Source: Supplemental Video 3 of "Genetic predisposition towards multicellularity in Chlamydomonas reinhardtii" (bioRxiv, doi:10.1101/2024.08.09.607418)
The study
The authors mixed ten unicellular C. reinhardtii strains in equal proportions and kept replicate populations for 40 weekly transfers (about 600 generations), either with the predator Paramecium tetraurelia or under selection for fast settling by slow centrifugation. They picked isolates by colony appearance and light microscopy, and compared them with the founder strains.

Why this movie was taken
It is one of a set (Videos 2-7) of isolates from the predator-treated populations, with a founder strain filmed for comparison in Video 1. Which isolate is in Video 3 is not stated. Cells were vortexed, diluted and grown in TAP medium in a 96-well plate, without predators. This is transmitted light on an inverted microscope at 200x, one greyscale panel, with no fluorescent marker; cells look dark on a pale background. The methods give one image every 30 min for 72 h; the file has 142 frames. The field is near the centre and bottom of a well. No clock or scale bar is visible in the first and last frames.

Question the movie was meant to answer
How do the cells of this isolate grow and divide over time, and do any groups of cells form by cells coming together, by daughter cells staying together, or in some other way?

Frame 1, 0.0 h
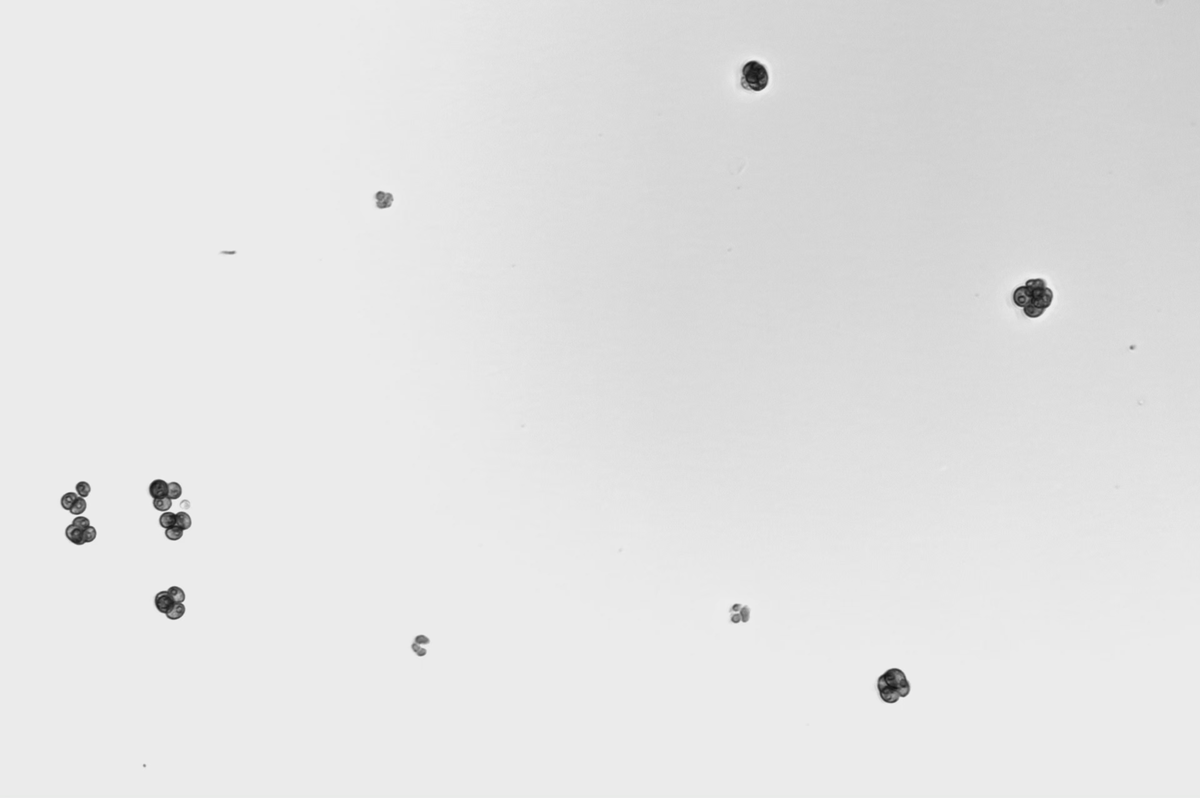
Chlamydomonas reinhardtii is normally a solitary swimmer with two flagella, one large cup-shaped chloroplast and a glycoprotein wall. A cell grows to several times its birth size, then divides by multiple fission: it resorbs its flagella and makes rapid successive divisions inside the mother wall, giving 2, 4, 8 or more daughters. In ordinary strains the daughters secrete a hatching enzyme that digests that wall, and they swim apart. A group can therefore arise if hatching fails or daughters stay attached, or if separate cells swim together and stick. Predator selection could favour either route, since groups are harder for Paramecium to swallow. Here the predator is absent, so any grouping reflects the isolate's own growth.

The isolate starts out already grouped: despite vortexing, most cells sit in compact clusters of about three to five visible cells, with a few looser trios. Their rounded, similar-sized members fit sister cells from one or two division rounds, but a single frame cannot exclude aggregation. The round body inside many cells is probably the pyrenoid, the chloroplast's carbon-fixing compartment. Three small, pale groups may be newly divided or unhealthy cells, and the faint disc beside one cluster is perhaps an empty wall or dead cell.

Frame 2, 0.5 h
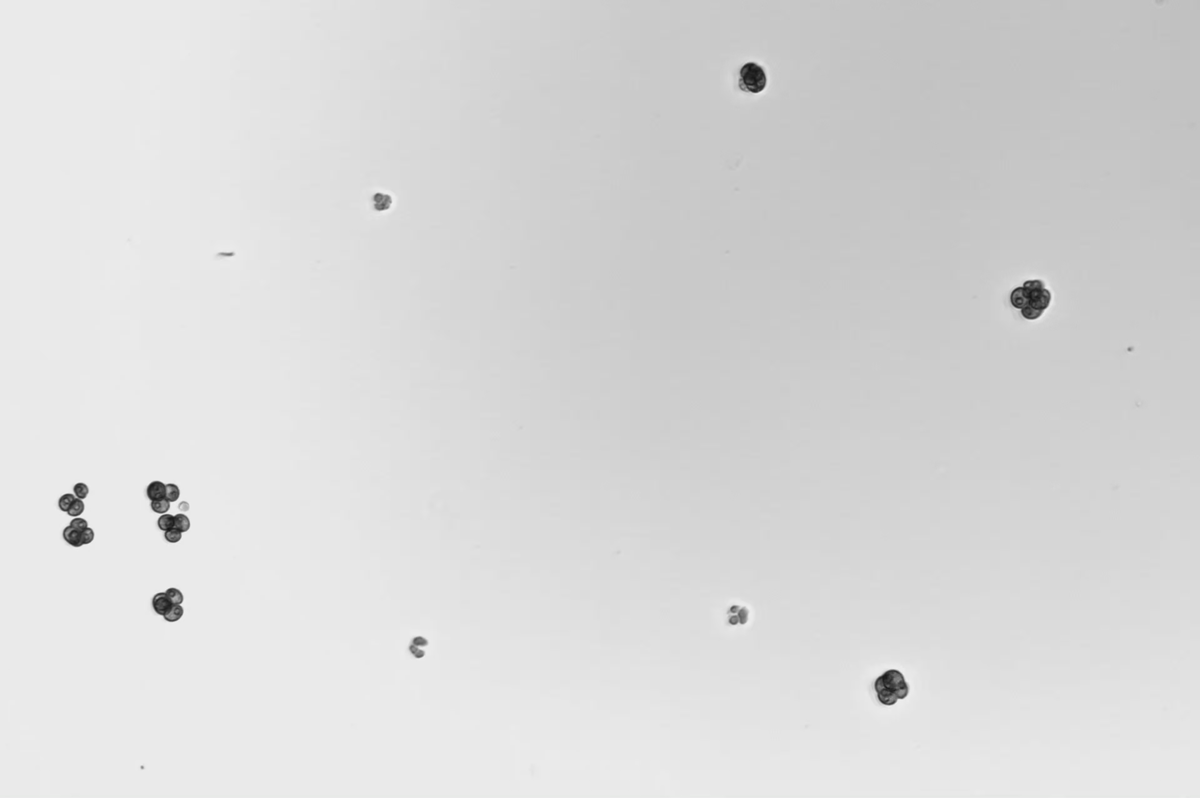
The clusters neither grew visibly nor divided in this half hour. Every group kept its members, and in the sharply resolved clusters each cell held the same place relative to its neighbours. That is expected if these cells are in the long growth phase of G1, which in other Chlamydomonas cultures lasts many hours before a short burst of divisions.

The stillness does say something about motility. Beating flagella would normally make a free cluster swim or tumble, yet the groups neither travelled nor turned appreciably; the slight displacement is shared by the whole field, so it is not swimming. The cells probably lack working flagella, have them trapped within retained wall or matrix, or are stuck to the well bottom; two images cannot separate these. No free swimmer has arrived or joined a group, so there is no sign of aggregation yet, though the interval is too short to rule it out. The small pale groups and faint disc also show no clear growth or breakdown.

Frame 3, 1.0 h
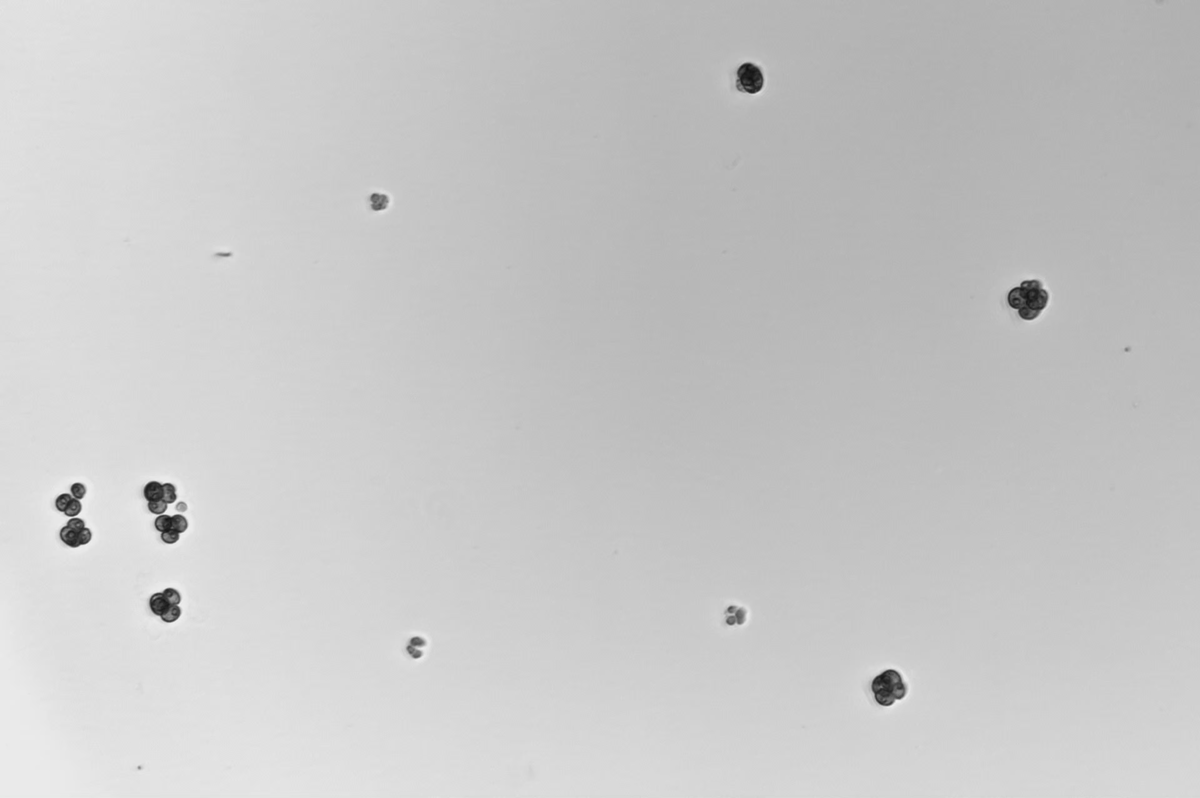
The isolate is still mostly in a quiet phase, but one cell may be starting to divide. In the cluster beside the faint disc, the cell to the right of the darkest member had a smooth, round outline half an hour ago and now looks notched on its outer side, as if it were two lobes. In Chlamydomonas, a cleavage furrow cuts in from one end of the cell along a band of microtubules and can finish within about half an hour, so a first cleavage is plausible. A slight rotation or a focus change could also produce the notch, so it needs to persist in the next frame to count.

All other clusters keep the same members in the same places, and no cell has left or arrived. A third image without swimming or tumbling strengthens the case that these groups are immobile. The pale groups show neither clear growth nor breakdown, so whether they are young or unhealthy remains open.

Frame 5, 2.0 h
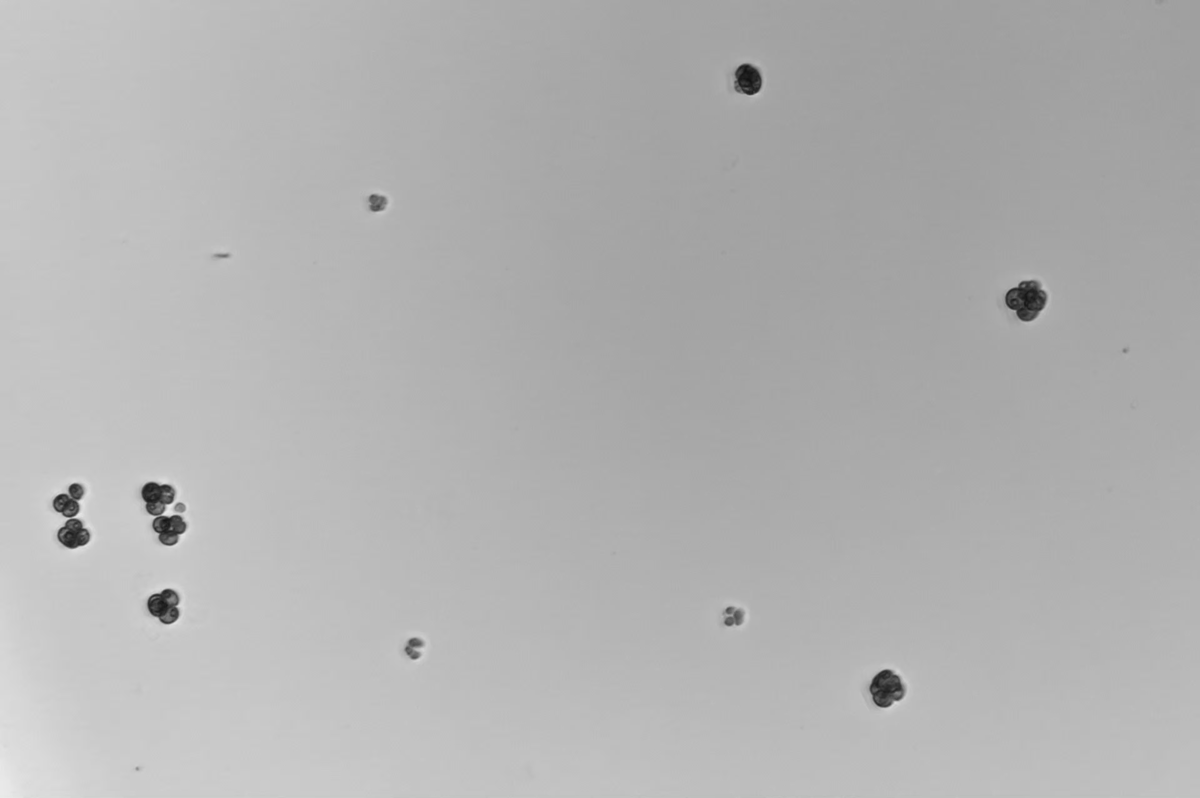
The possible first cleavage has held up, so division has begun in this isolate. The cell beside the darkest member of the cluster near the faint disc keeps its outer notch, and from 1.5 h a pale seam crosses it between the two lobes, still present at 2.0 h. A tilt or focus change would not be expected to leave a persistent furrow and partition in one cell while its neighbours stay smooth. The daughters remain pressed together in the place of their mother. In the cluster just below, the right-hand cell is round at 1.5 h and notched at 2.0 h, so it is probably starting its own first cleavage.

The other cells are still growing. Healthy clusters gain about 5% in projected area over this hour, against 0-2% in the pale groups, so they are enlarging rather than waiting in a lag. Every group keeps its members in the same arrangement, including the large cluster at the right, where the pyrenoid-like bodies stay in place. Such fixed neighbours suggest that wall or matrix holds the cells, though this does not reveal how the groups first formed. No cell has joined or left.

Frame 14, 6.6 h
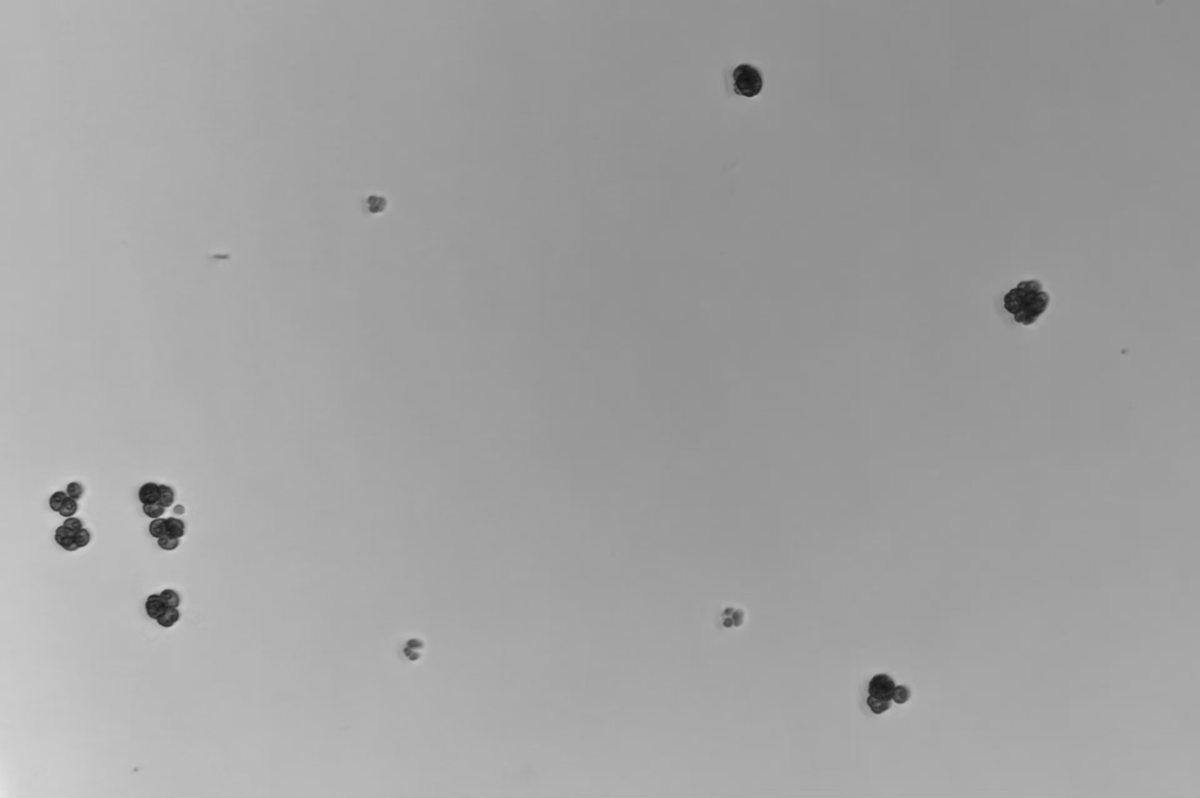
Division has spread from single cells to several clusters, and the new cells stay in place. In the cluster beside the disc the first cell to cleave now holds several lobes, and the notched cell in the cluster below it is subdivided by about 3 h. In the right-hand cluster the largest smooth cell breaks up into many small lobes between 4.1 and 5.1 h, while the cluster's area rises only about 4% from 3.6 h. That is what multiple fission predicts: cleavage partitions existing cytoplasm without adding volume. The lowest left-hand cluster starts at about 3.6-4.1 h in one member, leaving the others smooth. Over the whole interval healthy clusters gain about 16-19% in area, so growth and division overlap within a group. No daughters have left and no outside cell has joined, which favours daughters staying together, although hatching may simply not be due yet.

The lower-right cluster did something more. Its upper part turned knobbly by 3.6 h, then between 3.6 and 4.1 h the cluster opened from a compact ball into an attached, branched group with one round cell on its outer side. Perhaps a confining wall gave way while other attachments held, or the cluster toppled. The pale groups still have not grown, which makes poor health likelier than youth.

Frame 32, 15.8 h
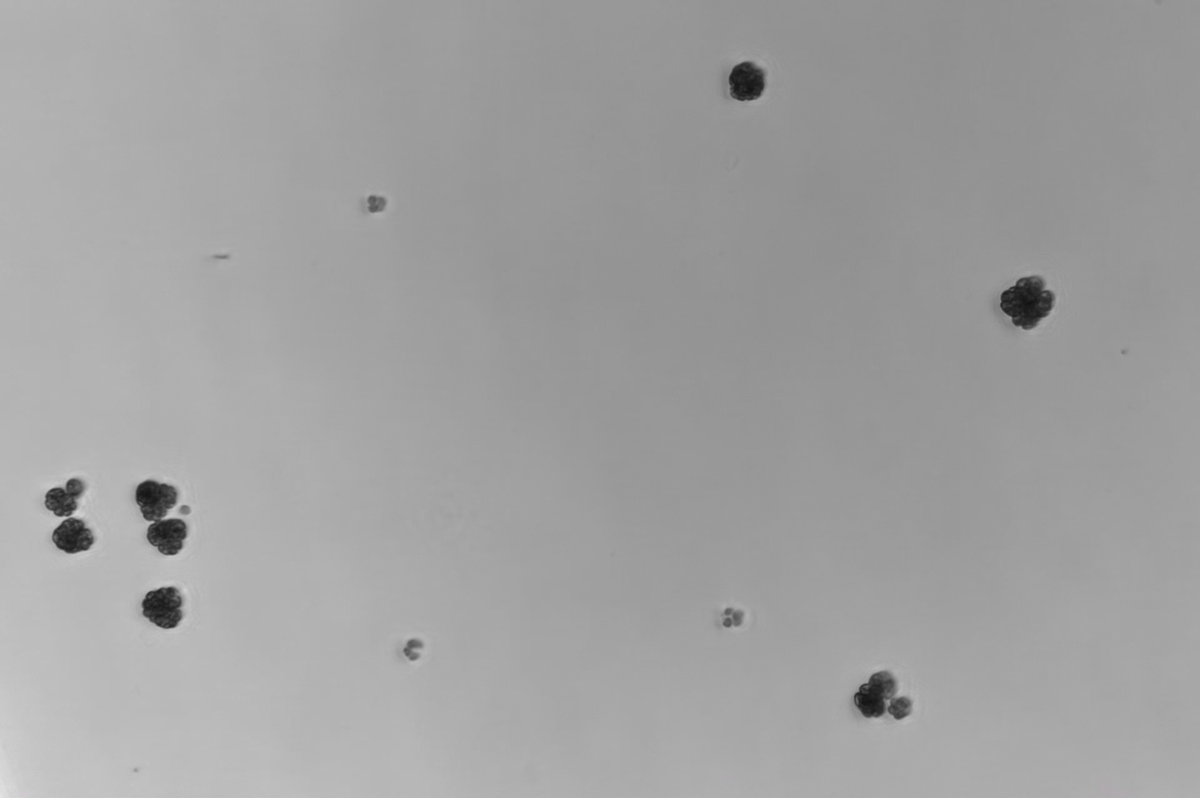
Multiple fission has now reached nearly all healthy cells, and the daughters are being retained. The last smooth cells of the lowest left-hand cluster subdivide by about 10 h, leaving a lobed mass. The lower two cells of the loose trio cleave at roughly 9-11 h while their upper companion stays undivided. In the lower-right cluster the round outer cell is smooth at 9.2 h, shows a bright notch at 9.7 h, and is a small lobed packet by about 11 h. That cell had a clear outline and no near neighbour, so its daughters can be followed: they stay together. Timing differs between clusters and even within one, probably because each cell divides once it has grown enough.

The right-hand cluster still holds its progeny about ten hours after its largest cell divided, and its area has grown by roughly half in this interval, so its daughters are growing in place. In ordinary strains hatching would be expected by now, making failed separation likelier than a delay; retained mother wall or matrix probably holds them. No cell swims in, so this enlargement is clonal.

The main body of the lower-right cluster shifts its lobes again but stays attached, perhaps as division pushes its members apart. The pale groups remain inert, probably dead or arrested.

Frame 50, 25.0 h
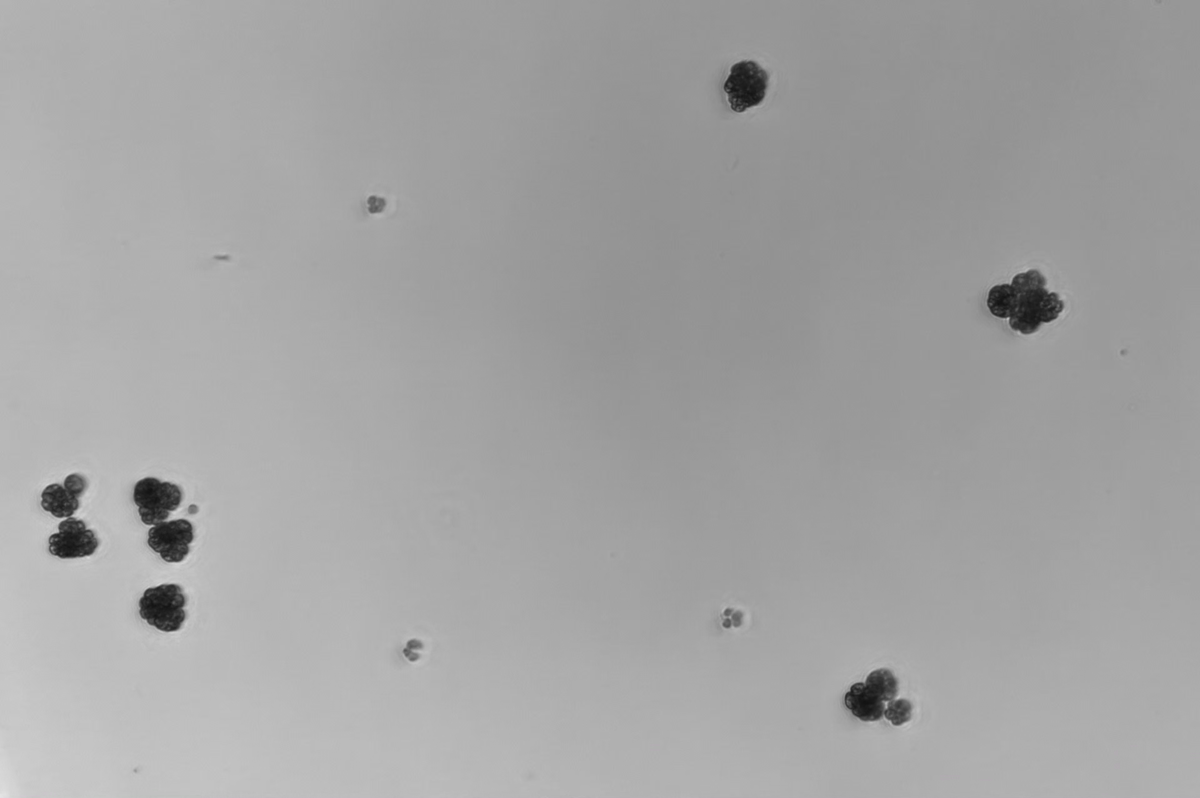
The clusters are now mainly growing and loosening from within, and still release no visible daughters. The right-hand cluster spreads gradually, then from about 20-22 h pushes out a side lobe that stays attached, turning a compact rosette into a few broad lobes. Each lobe is probably a packet of related cells, swelling and pressing its neighbours apart while shared wall or matrix holds them together.

The top cluster stays nearly round until about 21 h, then bulges with cells at its lower edge, while the cluster below the trio raises a distinct lobe at 23.5-25 h. An enclosing mother wall may be stretching or tearing locally, so hatching could be partial rather than absent. In the lower-right cluster, the outer packet formed by division at about 10-11 h keeps its few lobes and simply enlarges, so those sisters have stayed together for about 14 h. The trio's upper cell is still single and enlarging.

Neighbouring left-hand clusters press close without visibly merging, and nothing joins from outside, again favouring retained daughters over aggregation. The pale groups remain inert.

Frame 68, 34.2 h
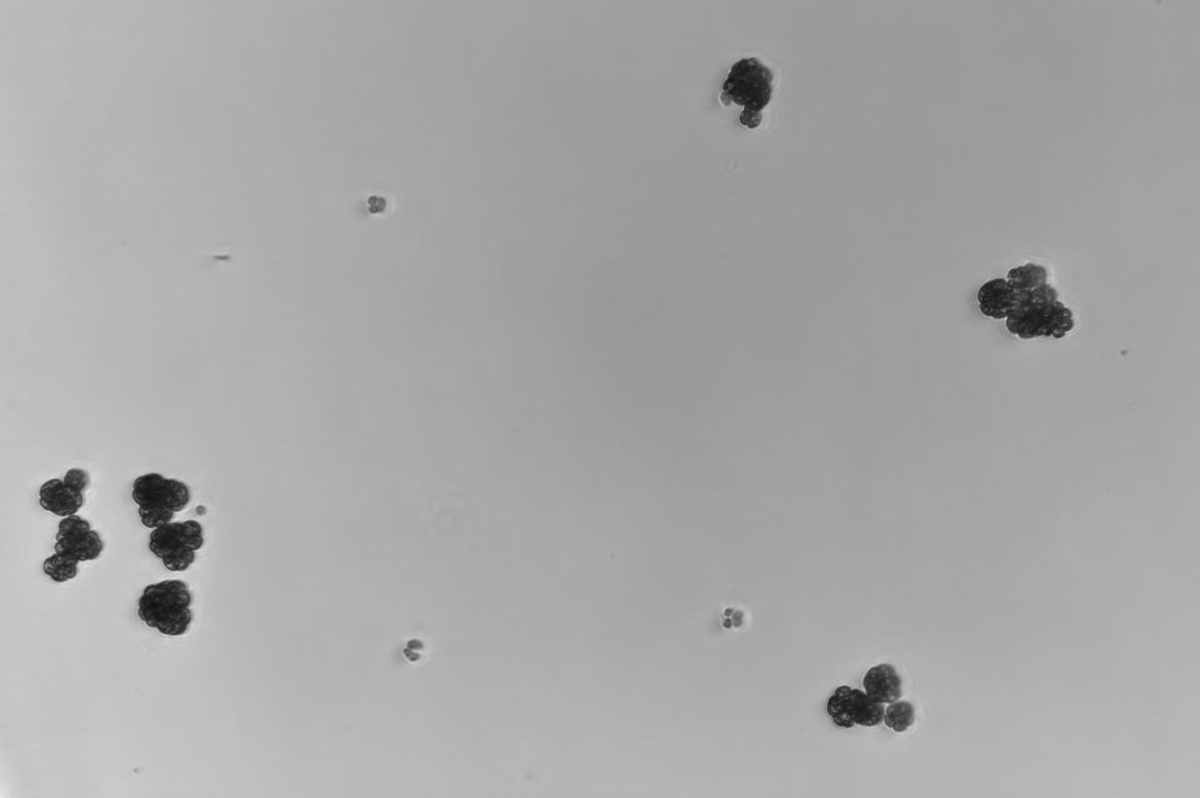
The clusters are rearranging into chains of attached packets, which points to partial hatching: each mother wall probably opens locally, letting a packet of daughters slide out while remaining wall or matrix tethers it. The cluster below the trio shows this best, elongating by about 27-30 h and then extending a lobe of several cells downward. The top cluster's lower bulge narrows into a small, necked packet around 31 h, beside a pale body that may be a dead cell or shed wall. The lower-right cluster's main body opens into two lobes between about 28 and 30 h. None has detached.

A late first division is also visible. The trio's upper cell stays single for about 28 h, its diameter growing roughly 1.5-fold, then a pale furrow cuts across it between 28.6 and 30 h and its interior becomes finely divided. The outline stays round, so its daughters are held inside what is probably the mother wall, some 19 h after its two companions divided.

The right-hand cluster mostly broadens. The faint disc moves outward as the neighbouring clusters expand, so it is probably pushed passively. The lower-right cluster's outer packet enlarges and rounds up with its lobes still joined. Nothing joins from outside, and the pale groups remain inert.

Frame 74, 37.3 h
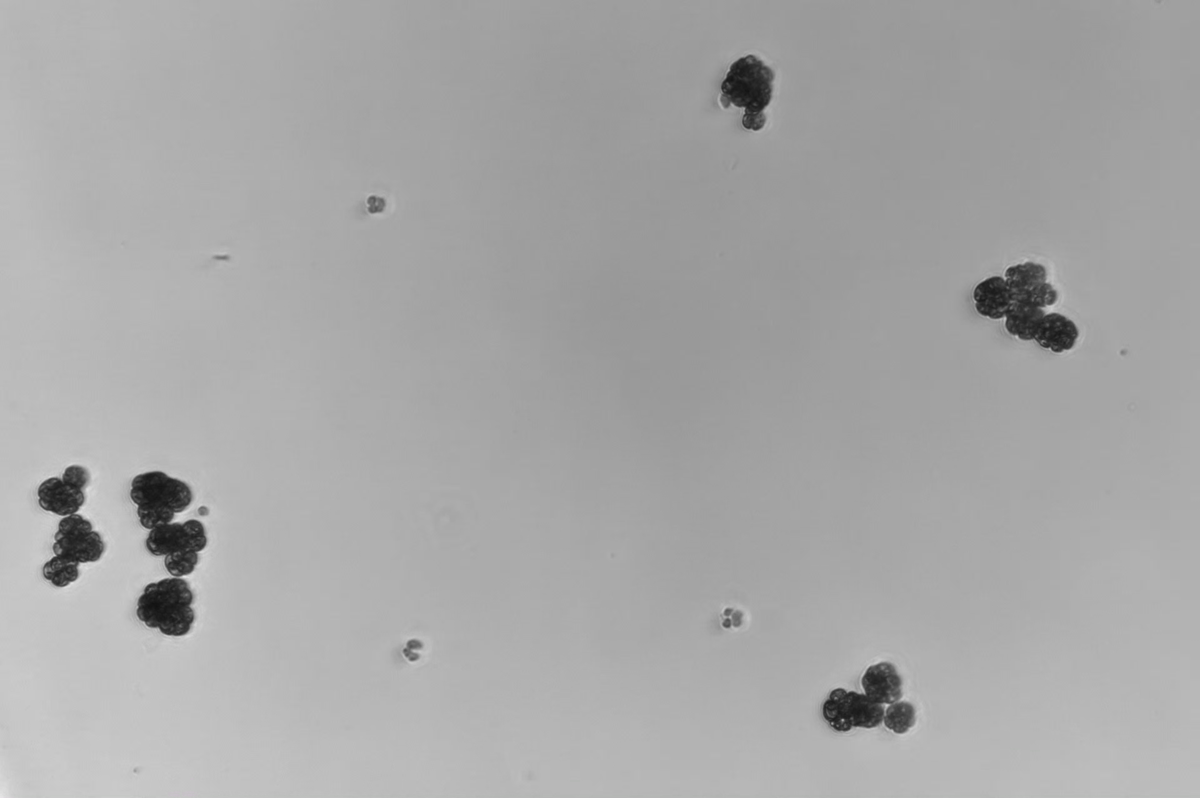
The right-hand cluster has now opened in a sudden step, making it another case of partial separation without release. Its lower lobes stay packed together until 35.2 h, but by 35.7 h the outermost has swung outward as a rounded packet of many cells, joined to the rest by a narrower waist, and it then holds that position. Growth alone would move it gradually, so pressure from the enlarging cells probably built up until a retained wall gave way, while remaining wall or matrix kept the packet tethered. A packet toppling off the pile could look similar.

The cluster beside the faint disc does this more modestly: its lower packet becomes more distinct from about 35.2 h and stays attached. The other healthy clusters largely keep their shape, so these openings occur cluster by cluster rather than in synchrony. Nothing detaches or joins, which still fits clonal growth, and the pale groups remain inert.

